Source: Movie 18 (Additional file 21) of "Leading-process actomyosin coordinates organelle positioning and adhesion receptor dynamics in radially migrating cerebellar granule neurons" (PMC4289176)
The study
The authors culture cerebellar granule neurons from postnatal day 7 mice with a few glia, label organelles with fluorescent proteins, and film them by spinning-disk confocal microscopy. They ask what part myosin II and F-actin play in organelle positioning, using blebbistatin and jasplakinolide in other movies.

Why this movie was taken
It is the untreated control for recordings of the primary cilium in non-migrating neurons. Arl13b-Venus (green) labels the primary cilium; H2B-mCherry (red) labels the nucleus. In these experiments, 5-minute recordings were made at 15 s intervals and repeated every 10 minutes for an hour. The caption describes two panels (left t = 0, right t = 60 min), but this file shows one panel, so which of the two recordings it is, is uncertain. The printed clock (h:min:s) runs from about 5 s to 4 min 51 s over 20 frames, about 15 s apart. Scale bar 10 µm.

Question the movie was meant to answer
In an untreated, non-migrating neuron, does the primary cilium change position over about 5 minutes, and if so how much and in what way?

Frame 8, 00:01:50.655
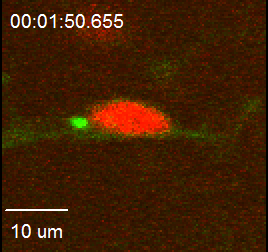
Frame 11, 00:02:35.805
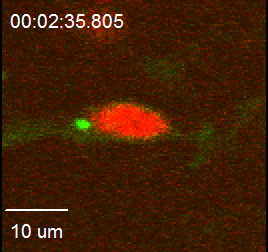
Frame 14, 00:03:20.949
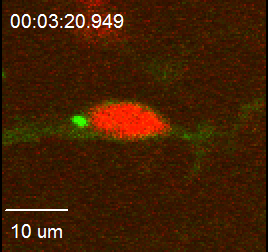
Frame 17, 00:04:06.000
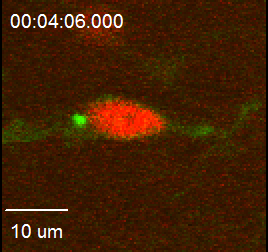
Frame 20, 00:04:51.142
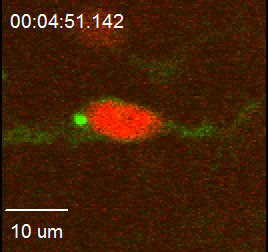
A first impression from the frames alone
The trailing process remodels just before the nuclear rear moves in, as if a rear restraint were released. Seen in frames: at about 3:21-3:36 the rear of the nucleus tapers to a point aimed into the trailing process, and a continuous Arl13b-positive shaft reappears there. The side branch then thins, and Arl13b gathers into a swelling in the shaft by 3:51-4:06. From 3:51 the nuclear rear, which had held its place to within about 0.5 µm for over three minutes, moves in by roughly 1 µm by 4:36. The cilium stays still. The notes treat the branch and the nuclear advance as separate events, but their order suggests a link. Inference: the rear was held under tension by an adhesion or branch, and its release or a local contraction let the nucleus move. This would drive the nucleus from behind without any advance of the centrosome. One event in one cell cannot separate this from coincidence, or from a slow change in tilt or focus.

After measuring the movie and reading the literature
Nucleus shifts as tail reshapes; release unproven
In one resting nerve cell the thin process behind the nucleus reshapes and, within about 45 seconds, the whole nucleus drifts about one micrometre towards a still cilium, but this was seen once and nothing shows that a restraint was let go.

What could not be tested comes first: no file has both a visible trailing process and frames fast enough to repeat the order, apart from this one, and none has the branch cut or adhesion or myosin labelled in this experiment. Everything causal below is inference from one event in one cell.

Seen. The neuron has its cilium on the left and a thin process on the right. The nuclear rear, stable for three minutes, moves in by about 1.1 µm, far above the pixel-noise error of 0.02 µm. The right-hand process grows a branch at frames 11-13 and its shaft brightens in frames 14-16. The cilium stays still.

The order is partly supported. Measured against the trend of frames 1-13, the shaft departs at frame 14-15 and the rear at 16-17, about 30 s later. A broken-line fit instead starts the retreat near 3:21, with the shaft. The taper is not distinctive. The shaft was continuous in frames 1-8, and a knot already sat where the swelling forms.

The release reading is not supported. A freed restraint predicts a recoiling branch and a springing rear. The thinning branch reaches farther out, the shaft stays continuous, and the nucleus creeps for over a minute. Its front also moves about 0.8 µm, so the whole nucleus translates. The same nucleus made an earlier excursion of about 0.8 µm at frames 3-7 with no branch. Steady area and integrated red, and the still cilium, argue against drift or focus as the main source.

Other recordings are mixed. A nuclear end moves 1 µm or more within a minute in 2 of 4 (Movie 19, Movie 20 left), but not in Movie 8 or in Movie 20 right, which is after jasplakinolide by caption; Movie 19's drug status is uncertain. So such movement is not rare here, nor universal.

The paper reports none of this. Figure 7 plots only the cilium. Its Discussion has the soma sliding past adhesions before they disassemble in the trailing process. The nearest work opened, a review, already covers reduced soma adhesion and rear actin before nuclear movement; another favours front pulling in granule cells. What would be new is a trailing-process branch before a small step in a stationary cell. My searches covered only PubMed Central titles and abstracts.

I put ordinary nuclear movement coinciding with filopodial activity at about 55%, a common cause at 22% and release at 10%. Many untreated cells in z-stacks at 15 s or faster, then laser cutting of the branch, would decide.

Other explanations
1. Common cause, about 22%. A contraction or shape change moves cytoplasm into the process and then the nucleus. For: shaft gathering at or just before nuclear movement; local green up about 70%. In Movie 11 trailing signal rises as the nucleus sets off (9.6-12 to 19.7, frames 15-17), one case, confounded by soma cytoplasm left behind. Against: no contractility label.
2. Rear restraint released, about 10%. For: order branch, shaft, nucleus on the trend test. Against: branch lengthens as it thins; shaft stays continuous and brightens; no recoil; nucleus creeps for over a minute; front moves too; an earlier front advance needed no release.
3. Focus, tilt or projection as the main source of the nuclear shift, about 8%. For: slightly lower red late; the 50% rear contour moves more than the 15% one. Against: area and integrated red steady, cilium still, mask translates; Methods say z-stacks were taken, though not whether this file is a projection. Could still explain part of the thin branch and shaft changes.
4. Other or mixed, about 5%. Stage drift is unlikely: static features show no common 1 µm shift.

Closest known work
Nearest opened: PMC7490296 (review): less adhesion at the soma helps translocation, from a granule-cell detachment assay (Jiang 2015), and rear F-actin precedes nuclear movement in interneurons (Martini & Valdeolmillos 2010). Same idea, tested in migrating cells; left as new only a trailing-process branch before a small step in a stationary cell.
PMC7080992 (review, opened): granule cells on flat substrate pulled from the front; rear de-adhesion judged less important; cites Umeshima 2007 (not opened) on nuclear movement independent of the centrosome.
PMC4289176 (source, opened): rear adhesion loss not tightly linked to soma advance.
PMC3062553 (opened): endocytosis and trailing-process resolution in SVZ neurons.
PMC7642122 (opened): leading-process branches and nucleokinesis in interneurons.
PMC5331215, PMC11790904: abstract openings only.

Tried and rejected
Drift from a static blob and the right-hand process: scatter -3 to +2 px, no common shift; the blurred red nucleus was too noisy. Movie 19 drift: a neighbouring nucleus stays within 2 px along the axis of movement, so its roughly 6 µm shift is real along that axis. Movie 8 neighbour registration hit the search limits and is not used; likewise the Movie 19 process registrations. Movie 19's single panel: before or after drug uncertain. Movie 20's right panel is after jasplakinolide by caption. Branch-shaft trade-off: none. Movie 11 after frame 19: nuclei merge, unusable. Movie 2 viewed, not measured. My first report said shaft and nuclear onset coincide; the trend test went against that and it is now stated as unresolved. Cross-correlation not attempted: one event.

